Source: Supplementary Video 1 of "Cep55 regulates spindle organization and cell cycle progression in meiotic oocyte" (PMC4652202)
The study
The authors examine where Cep55 is found in mouse oocytes during meiotic maturation in culture, and test its role by siRNA knockdown and antibody injection.

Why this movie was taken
It is part of the basic description of Cep55 localization, complementing staining of fixed cells with live imaging. An oocyte from an ICR mouse was injected with mRNA encoding Cep55 fused to GFP and filmed on a spinning disk confocal microscope (20× objective) during the first meiotic division; no knockdown is mentioned for this movie. Four panels, left to right: Cep55-GFP (green), transmitted light, DNA stained with Hoechst 33342 (shown in red; added 15 min before imaging), and the merge. The printed clock runs from 0 to about 3 h over 19 frames, so about 10 min apart. Scale bar 25 µm. How this movie differs from Supplementary Video 2 is not stated.

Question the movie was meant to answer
Where is Cep55-GFP in the living oocyte relative to the chromosomes, and does its distribution change over time?

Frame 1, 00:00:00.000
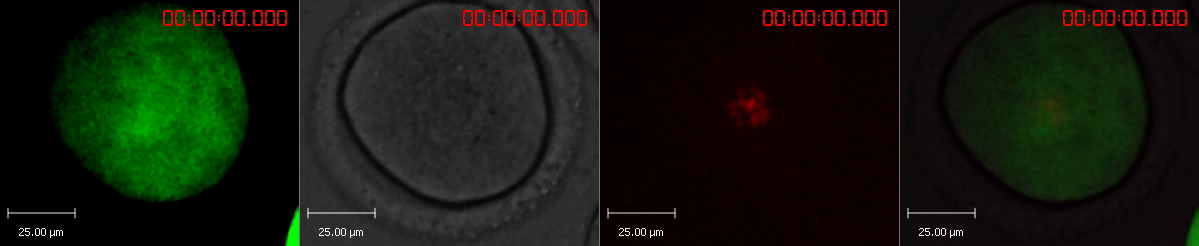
A mouse oocyte in its first meiotic division must halve its chromosome set while keeping nearly all its cytoplasm. It has no centrioles: in mouse oocytes generally, many acentriolar microtubule-organizing centres assemble around the chromosomes and are sorted into two spindle poles. Actin then helps move the spindle to the cortex, where a small polar body is cut off. In somatic cells Cep55 sits at centrosomes and later at the midbody, where it recruits abscission machinery. The movie asks where the tagged protein goes in a cell that lacks ordinary centrosomes.

This oocyte is probably in late prometaphase or metaphase I. Its chromosomes form a lumpy cluster about 15 µm across near the cell centre and are not separating. No plate is seen edge-on, but a plate seen face-on or obliquely could look like this, so the exact stage is open. Transmitted light shows no clear germinal vesicle or polar body inside the zona pellucida. Cep55-GFP fills the cytoplasm in a mottled pattern, the darker patches probably being organelles that exclude it. A poorly bounded zone, roughly 1.4 to 1.5 times as bright as cytoplasm away from it, overlaps the chromosome region and is centred to one side of it, without distinct poles or foci. That may be recruitment to the spindle, but soluble protein in an organelle-poor region could look the same, and microtubules are not labelled. Injected mRNA may also raise Cep55 above its normal level, enlarging the diffuse pool.

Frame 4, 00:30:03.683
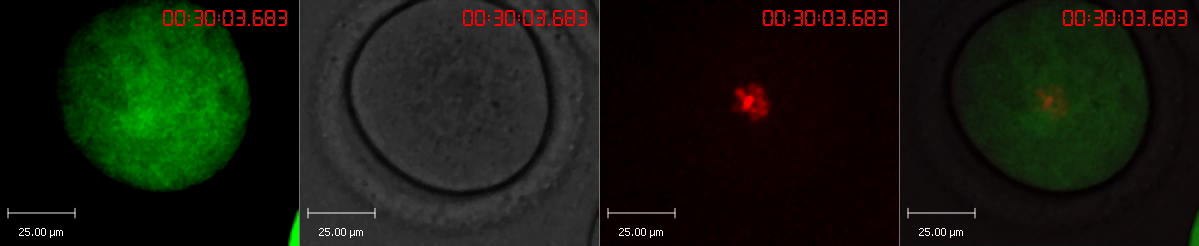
The oocyte remains in late prometaphase or metaphase I, its bivalents still together near the cell centre. In mouse oocytes generally, these stages last hours while microtubules form a bipolar array and kinetochore attachments are repeatedly made and corrected. Here the lumpy chromosome cluster changes outline every ten minutes and becomes slightly tighter by 20 to 30 min, by roughly 15% in spread. Such gathering would fit spindle forces on the bivalents, although rotation of the cluster, a shift in focus or the very weak first Hoechst image could contribute. The stronger Hoechst signal need not mean condensation, since the recently added dye may still be entering.

Cep55-GFP has not clearly redistributed. Its mottled cytoplasmic texture fluctuates, but the modestly enriched zone overlapping the chromosomes and extending to one side of them persists at about the same strength, making a chance fluctuation less likely. It still shows no spindle outline or paired poles, so association with a spindle remains a guess.

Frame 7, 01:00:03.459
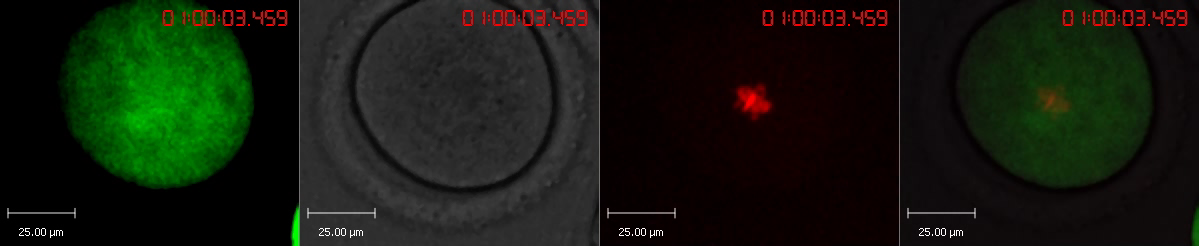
The oocyte is holding its bivalents together with no sign yet of separation, as in late prometaphase or a metaphase I plate seen at an angle. The group keeps the same overall size and nearly the same place from 30 to 60 min, about 14 by 12 µm. Gaps between lumps fill in partly, but the group does not shrink or flatten, so this need not mean that bivalents are drawing closer: tilting, small rearrangements or stronger Hoechst labelling could all do it. A group that stays this steady while its lumps shift fits chromosomes held by a spindle whose attachments are still being tested. It has not moved appreciably toward the cortex.

Cep55-GFP remains mostly cytoplasmic. Its modest enrichment stays centred several micrometres to one side of the chromosomes, and varies in sharpness without growing. This repeated offset argues against simple binding to DNA. It could mark one side of a spindle or a gathering of microtubule-organizing centres, but with no matching opposite focus, an organelle-poor pocket of soluble protein explains it equally well.

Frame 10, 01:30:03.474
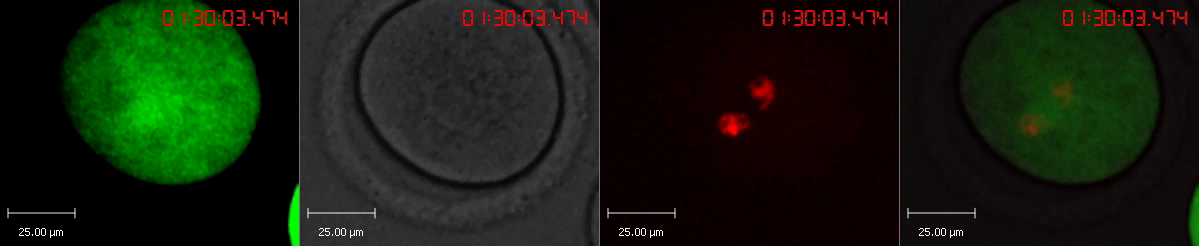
The oocyte has entered anaphase I, pulling its homologous chromosomes apart. The compact group at 70 min is stretched into two joined lumps by 80 min, then forms two clear masses about 17 µm apart at 90 min. In mouse oocytes generally, APC/C activates separase, which cuts cohesin along chromosome arms so the spindle can separate homologues. From 80 to 90 min the separation is lopsided: one set advances about 7 µm toward the margin while the other barely moves, so the midpoint of the pair shifts about 3 µm outward. In other mouse oocytes, actin pushes the whole spindle toward the cortex after anaphase begins [PMC6168559], which may be starting here. The sets still lie well inside the oocyte in this view, one near its centre, and no furrow or polar body is visible.

Cep55-GFP enrichment now spreads over the region between and around the chromosome sets. It looks brighter at 90 min only because the whole oocyte does; relative to the cytoplasm it is unchanged. Its earlier offset lay close to the axis of separation, on the side toward which the leading set moves, which strengthens the case for spindle association. It has no sharp poles or midzone band, so organelle exclusion from the spindle could still concentrate soluble protein there.

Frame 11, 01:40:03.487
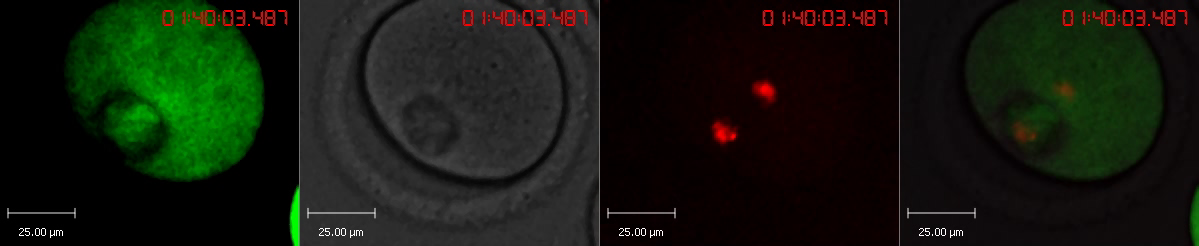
The oocyte has begun cytokinesis: a polar body about 20 µm across is being cut off around one set of homologues while the other set stays behind. In ten minutes a rounded boundary appears in transmitted light, matched by a Cep55-GFP-poor ring that is probably a membrane cleft, and the sets move from about 17 to 22 µm apart. Nearly all of that comes from the leading set, which travels another 5 µm toward the margin, so the division apparatus as a whole is probably still being carried outward. In mouse oocytes generally, a contractile actomyosin ring placed by the spindle and nearby cortex drives the ingression, and furrowing follows about half an hour after anaphase onset [PMC6168559], as here. The polar body overlaps the oocyte's outline, so it is probably budding partly along the viewing axis, or sitting in a pocket of the oocyte; depth is not recorded.

Cep55-GFP enters the polar body, with a brighter patch about midway between the sets, on the side facing the oocyte. That fits spindle midzone association, but it is no brighter than nearby cytoplasm, and there is no compact midbody focus yet.

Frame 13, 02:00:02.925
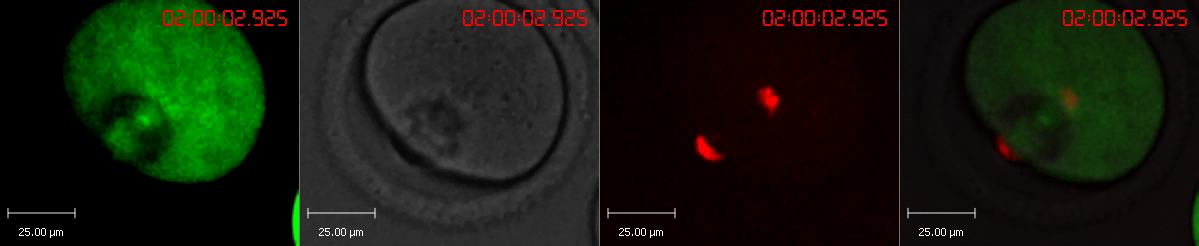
The oocyte is in late anaphase to telophase I, separating the two homologue sets further while its cleavage furrow closes between them. The sets go from about 22 to 26 and then 30 µm apart. The outer set travels about 9 µm toward the margin while the retained set moves about 1 µm the same way, so midzone microtubules sliding apart cannot be the whole cause. The midpoint of the pair has moved about 11 µm toward the cortex since 80 min. That matches the shift of about 8 to 9 µm seen in other mouse oocytes when actin pushes the anaphase spindle outward [PMC6168559], though actin is not seen here. By 120 min the margin over the outer set bulges slightly, the first outward sign of the polar body. The outer set compacts into a smooth crescent, its hollow side facing the oocyte, and the retained set is a compact blob.

Cep55-GFP now condenses into a compact spot by 110 min, sharper at 120 min, on the line between the sets but nearer the retained one (about 12 against 18 µm), and surrounded by a GFP-poor zone. Position and timing fit a forming midbody. In fixed mouse oocytes Cep55 sits at the midbody ring [PMC10654508], and passive exclusion explains so small a focus less well. Most of the protein remains cytoplasmic, and no abscission is visible. Because the spot lies inside the rounded boundary and the outer chromosomes lie at or beyond its edge, that boundary may be partly the furrow seen obliquely, not the polar body's full outline.

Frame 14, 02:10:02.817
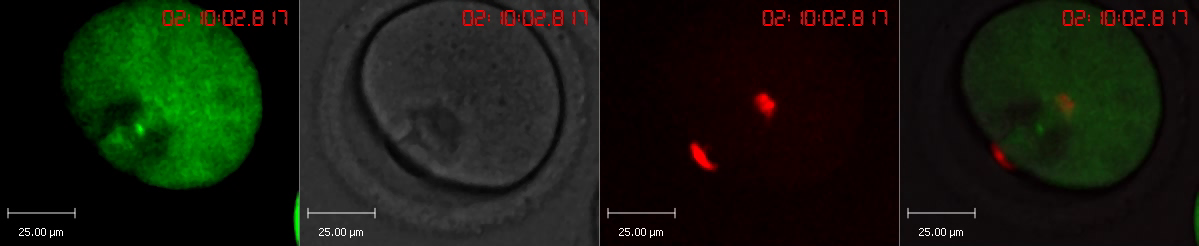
The oocyte is in telophase I: chromosome separation has almost stopped, and the spindle's middle is being gathered into what is probably a midbody. The two sets are now about 31 µm apart, barely more than at 120 min, so the fast phase of separation seems over. The outer set lies as a thin plate in the slight bulge at the oocyte's margin, and the retained set is compact.

Cep55-GFP tightens into a spot of roughly 3 by 4 µm, for the first time clearly brighter than any nearby cytoplasm, about twice the oocyte's typical level. It stays on the line between the sets, still somewhat nearer the retained one, and is elongated across the division axis, as expected if a closing furrow squeezes overlapping midzone microtubules into a disc. Active recruitment is likely, although a shift in focal plane at this time could add some brightness. GFP-poor zones flank the spot, and the rounded boundary has become an irregular wedge reaching the margin. This supports reading it as furrow membrane rather than the polar body's outline. Abscission is not visible.

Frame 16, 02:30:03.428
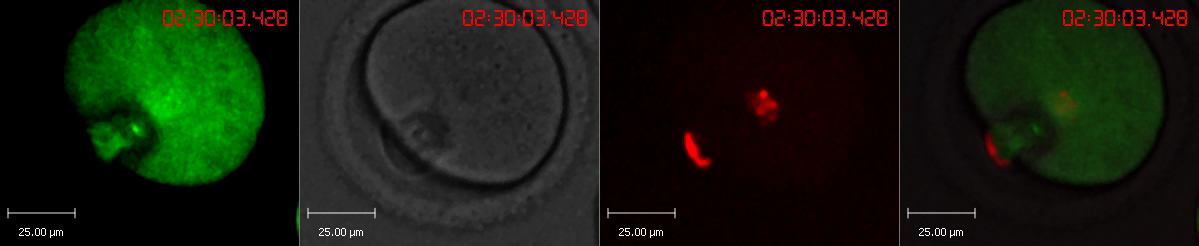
The oocyte is pushing the first polar body outward while a narrow bridge still appears to join the two cells. The outer homologue set lies in a bulge that has grown beyond the oocyte's margin, plain in transmitted light at 140 min and deeper at 150 min. Cep55-GFP-containing cytoplasm forms a lobe beside it, tapering toward the midbody spot. GFP-poor zones curve around this neck, strengthening the furrow interpretation, with the cleft probably seen obliquely. Chromosome spacing stays at about 32 µm, so the spindle has probably stopped elongating.

The midbody spot stays compact and sharp against its immediate surroundings, but relative to the oocyte's cytoplasm it declines from about 2.1 to 1.7 times; its brighter look at 150 min comes with a brighter whole cell. It shifts outward by only a few micrometres and approaches the midpoint between the sets. This persistence fits a stable bridge more than a passing cluster; abscission is not visible.

The retained set loosens into several lumps by 150 min while the polar-body set stays compact. The oocyte may be beginning to rearrange its chromosomes for meiosis II, though tilt could contribute. Cep55-GFP rises around these chromosomes as they loosen, slightly at 140 min and to about 1.4 times the cytoplasm at 150 min, more than the general brightening explains. Recruitment to a new spindle or renewed organelle exclusion could both do this.

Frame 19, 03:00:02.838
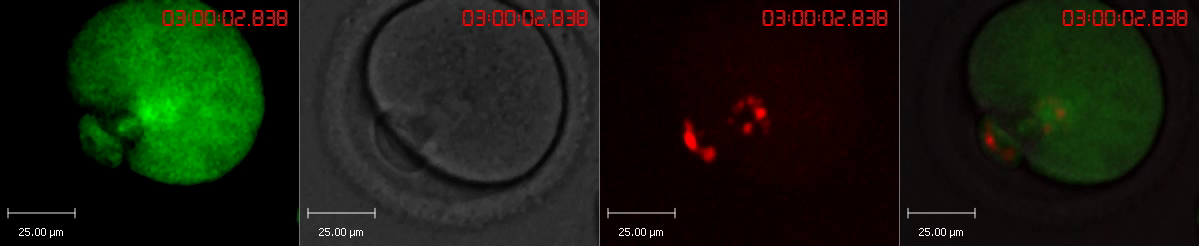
The oocyte is finishing polar body extrusion and probably starting to build its meiosis II spindle. The polar body now fills the bulge as a lens-shaped cell with its chromosomes inside, and by 170 min a Cep55-GFP-poor cleft separates it from the midbody spot. The furrow has therefore probably closed further, but a bridge too thin to see could remain, so abscission is not established. From 160 min the polar-body set, until now a smooth plate, divides into two unequal lumps.

The midbody spot loses contrast from 160 min, shifts about 5 µm outward and ends as a faint streak leading back to oocyte cytoplasm. Cep55 may be dispersing as the midbody matures, or the bridge may be leaving focus.

The retained chromosomes spread into an open arc and move about 5 to 6 µm toward the polar body, while the polar-body set comes back about 2 µm, cutting set spacing from about 32 to 24 µm. Loss of the anaphase spindle's outward push could allow this. The Cep55-GFP enrichment persists over the retained chromosomes at about 1.5 times the cytoplasm and moves with them. It could be recruitment to a new spindle, though without poles visible, organelle exclusion remains possible.

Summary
The oocyte completes a very unequal meiotic division: a spindle built without centrioles separates homologues, and a furrow around its middle cuts off a small polar body. From 0 to 70 min its bivalents stay together near the cell centre in this view, slightly tighter from 20 min and then steady, in late prometaphase or metaphase I. Anaphase is evident by 80 min, and two clear sets stand about 17 µm apart at 90 min. A cleft, probably furrow membrane seen obliquely, appears at 100 min. Separation is lopsided: the outer set travels to the margin while the retained set hardly moves, so the pair's midpoint shifts about 11 µm toward the cortex between 80 and 120 min. The sets reach about 31 µm apart by 130 min, while Cep55-GFP condenses between them from 110 min, probably at the forming midbody. The polar body begins to bulge at 120 min and is a lens-shaped cell by 180 min. From 150 min the retained chromosomes spread, then move back toward it, probably as a meiosis II spindle starts to form. Abscission was not established.

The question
The movie answers partly. Cep55-GFP is mainly cytoplasmic throughout and never coats the chromosomes. Before anaphase a zone about 1.4 to 1.5 times as bright as the cytoplasm overlaps them and is centred several micrometres toward the future polar body; at 90 min it lies around and between the separating sets without sharp structure. The clear change comes in late anaphase to telophase: a compact spot forms between the sets from 110 min, nearer the retained set at first, is strongest at 130 min and fades from 160 min. This fits midbody recruitment, and Cep55 has been found at the midbody ring of fixed mouse oocytes [PMC10654508]. Enrichment over the retained chromosomes returns from 140–150 min and persists. The oocyte in Supplementary Video 2 shows a stronger patch on the polar-body side of its chromosomes before division and a small spot in the cleft that lasts to the end. If it carries the same reporter, both localizations are repeatable and the fading here may be partly loss of focus. Spindle-pole localization is not resolved: microtubules and poles are unlabelled, organelle exclusion could mimic enrichment, and the protein comes from injected mRNA.

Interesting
The retained chromosomes close the gap to the polar-body set from about 32 to 24 µm after 150 min, with Cep55-GFP enrichment travelling alongside. A new spindle may be assembling near remnants of the old midzone. The movement is fairly clear, the cause uncertain. Filming microtubules in 3D, with free GFP as a control for organelle exclusion, would test it.

The whole division apparatus seems to move outward after anaphase begins, not just lengthen. In other mouse oocytes actin drives a similar shift of about 8 to 9 µm that makes the polar body protrude [PMC6168559]. Confidence is moderate, since depth is not recorded; 3D imaging of the spindle and actin, with acute formin inhibition, would test it.

The compact Cep55-GFP spot appears about 10 min after the cleft, suggesting that furrowing gathers the midzone before Cep55 concentrates there. Confidence is low at ten-minute sampling, and a diffuse patch is already present with the cleft. Faster imaging with membrane and midzone markers, plus acute furrow inhibition, would test the order and dependence.

